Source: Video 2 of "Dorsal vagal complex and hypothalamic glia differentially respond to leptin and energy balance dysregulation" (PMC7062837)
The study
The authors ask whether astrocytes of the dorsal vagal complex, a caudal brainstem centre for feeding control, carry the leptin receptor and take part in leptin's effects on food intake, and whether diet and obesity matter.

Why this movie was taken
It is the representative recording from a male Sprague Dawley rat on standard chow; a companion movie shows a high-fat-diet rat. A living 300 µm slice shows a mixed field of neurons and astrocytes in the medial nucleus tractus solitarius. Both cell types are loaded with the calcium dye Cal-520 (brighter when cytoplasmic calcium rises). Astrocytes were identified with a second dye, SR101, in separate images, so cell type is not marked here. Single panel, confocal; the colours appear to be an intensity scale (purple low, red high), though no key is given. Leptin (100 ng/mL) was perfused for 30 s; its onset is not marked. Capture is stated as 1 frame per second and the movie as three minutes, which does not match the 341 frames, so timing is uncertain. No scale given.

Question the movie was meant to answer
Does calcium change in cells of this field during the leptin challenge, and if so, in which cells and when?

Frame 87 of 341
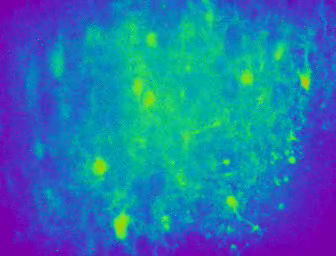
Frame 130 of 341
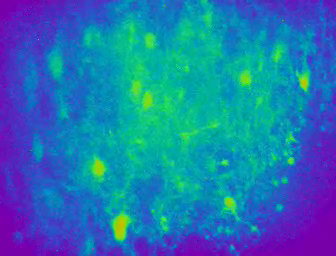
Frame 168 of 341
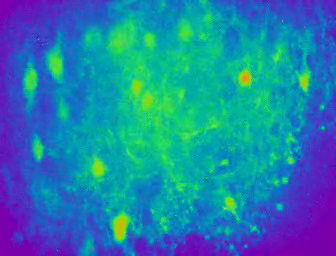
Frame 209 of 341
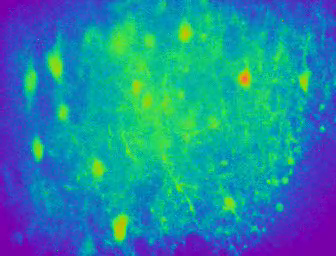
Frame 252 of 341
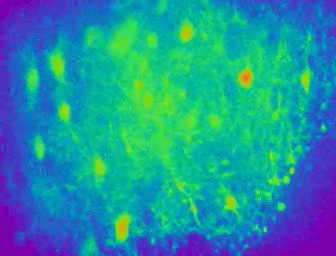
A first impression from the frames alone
Separated somata begin a slow calcium rise almost together while cells between them stay flat. Seen: between frames 137 and 168 the left somata, broad top soma and right-hand soma brighten on both sides of the field, without a moving front. The lower central cell, round soma and large lower soma do not join. The upper left and right-hand somata end well above their frame 1 signal, so return to an earlier focus alone does not explain them. Inference: a shared trigger (leptin arrival, synaptic input or perfusion pressure) acts on a competent subset. Leptin onset and cell type are unmarked.

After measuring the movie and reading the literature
Scattered brainstem cells respond together; neighbours stay flat
In one film of a rat brainstem slice given leptin, six of six named, scattered cells begin a slow calcium rise within about 14 frames of each other while seven other labelled cells stay flat or dim; the paper already shows this as its leptin response but does not analyse the timing, and nothing in the film proves that leptin is the trigger.

No test available here can say what set these cells off: the leptin pulse is unmarked, and there is no vehicle pulse or blocker. What can be tested is whether the cells rise, and when.

They do. All six named somata rise by 28 to 68 times baseline noise between frames 110-130 and 175-190. Of 16 bodies measured, seven rise clearly, two are ambiguous and seven stay flat or fall, including all three the first reader named as non-joiners. In a blind search of 99 spots, the same seven somata gave the seven largest rises.

The timing claim needs narrowing. The six cross 10% of their own rise within about 14 frames, with left and right sides interleaved, so there is no front. Half-rises spread over about 30 frames. With a 25% criterion the six span 24 frames, and among 35 spots that rise at any time, recruitment runs from frame 107 to 236. Twelve of the 35 fall in one 20-frame window, more than chance. Onsets are clustered, not simultaneous. Neuropil brightens before most somata.

Focus contributes a little. Two responders sharpen and one flat cell gains 16% in integrated light, but the five responders measured gain 2.1 to 3.6 fold without lateral movement. Drift and a shared dip in several flat cells just before the rise keep a mechanical effect of switching solutions alive as a rival.

The paper already presents this event. Fig. 2D,E show the same field at rest and at peak, and about half of neurons and astrocytes are reported to respond. I found no onset timing or imaging vehicle control. The stated exposure differs, 30 s in Methods and '4 min' in the figure. The supplementary figures do not concern this experiment.

Fig. 2A-C proves to be this field transposed: 12 matched cells fit to about 5 pixels, against 96 for the best shuffle. By the authors' circles, three responders are neurons and one is an astrocyte; three are untyped. Circled cells that do not clearly respond include both classes, although one circled neuron looks partly red. So cell class alone does not explain who responds in this field.

The nearest other paper opened found astrocytes leading neurons by about 40 s under glucose deprivation. One typed astrocyte cannot confirm or refute that here, and the earliest responder is untyped. The high-fat-diet movie did not repeat the clustering, but its compression makes it a weak comparison.

Verdict: a real selective response, already in the paper. A shared bath event is the likeliest reason for the clustering; whether it is leptin, flow or relay is untested.

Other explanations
1. Perfusion switch or pressure, leptin irrelevant (about 30%). For: about 3.5 px drift before frame 135, and several non-responders dip and recover around frames 80-125, just before the rise. Against: the field is laterally still during the rise and 7 of 16 bodies stay flat or fall. Not excluded.

2. Focus shift as main cause (about 5%). For: left-margin and compact-top spots sharpen, texture correlation of non-responders falls from 0.98 to 0.92 by frame 180, round cell's integrated light +16%. Against: 2.1-3.6 fold integrated rises in responders; large lower -6%, margin +1%, lower central -10%; the right-hand soma is focused throughout. Contributes most plausibly to the blurred broad-top soma, which also gives the earliest onset.

3. Display scaling, bleaching or compression (about 2%). The codec refreshes every 30 frames, but rises are continuous and cell-specific.

4. Relay from a few first responders (about 35%, compatible with 1 or with leptin). For: staggered half-rises and recruitment up to about frame 236. An astrocyte-first relay is neither shown nor excluded: two circled neurons (10% at 140) precede the one typed astrocyte responder (144), but the untyped broad-top body is earlier (132.5).

5. Spontaneous coincidence (about 5%). Against: 12 of 35 onsets in one 20-frame window, p = 0.0002 under uniform timing.

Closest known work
Nearest: PMC7062837 (source, opened). Same field and response; leaves only the onset timing and the per-cell typing of this movie.

PMC6087883 (opened at selected passages): same kind of slice, dyes and frame rate, in mouse, with low glucose plus 2-deoxyglucose. About 67% of neurons and 74% of astrocytes respond, astrocytes about 40 s before neurons; bath exchange takes 45 s. Same: mixed responding subset after a bath change. Differs: stimulus, species, and a measured astrocyte lead. Our single typed astrocyte responder cannot test that lead.

PMC11381032 (opened at selected passages): leptin receptors on a subpopulation of NTS neurons, leptin enhancing vagal NMDA currents (abstract). Supports a competent subset and a possible synaptic route; electrophysiology, not field imaging.

PMC8027497 and PMC3893197: abstracts only; NTS gas-sensing calcium responses, and spontaneous slow calcium events in striatum.

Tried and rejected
First ROI set was displaced by the frame-label strip and missed the somata; redone. Earlier focus as sole cause rejected. Travelling front rejected. Cell class alone as the basis of selectivity not supported in this field. A strict single start rejected: 25% onsets of the six span 24 frames and recruitment runs to about frame 236. A six-in-14-frames chance calculation gave essentially zero but is biased because those cells were chosen for rising together, so I rely on the 12-of-35 blind count. Absolute timing not attempted: stated rate, duration and frame count disagree.

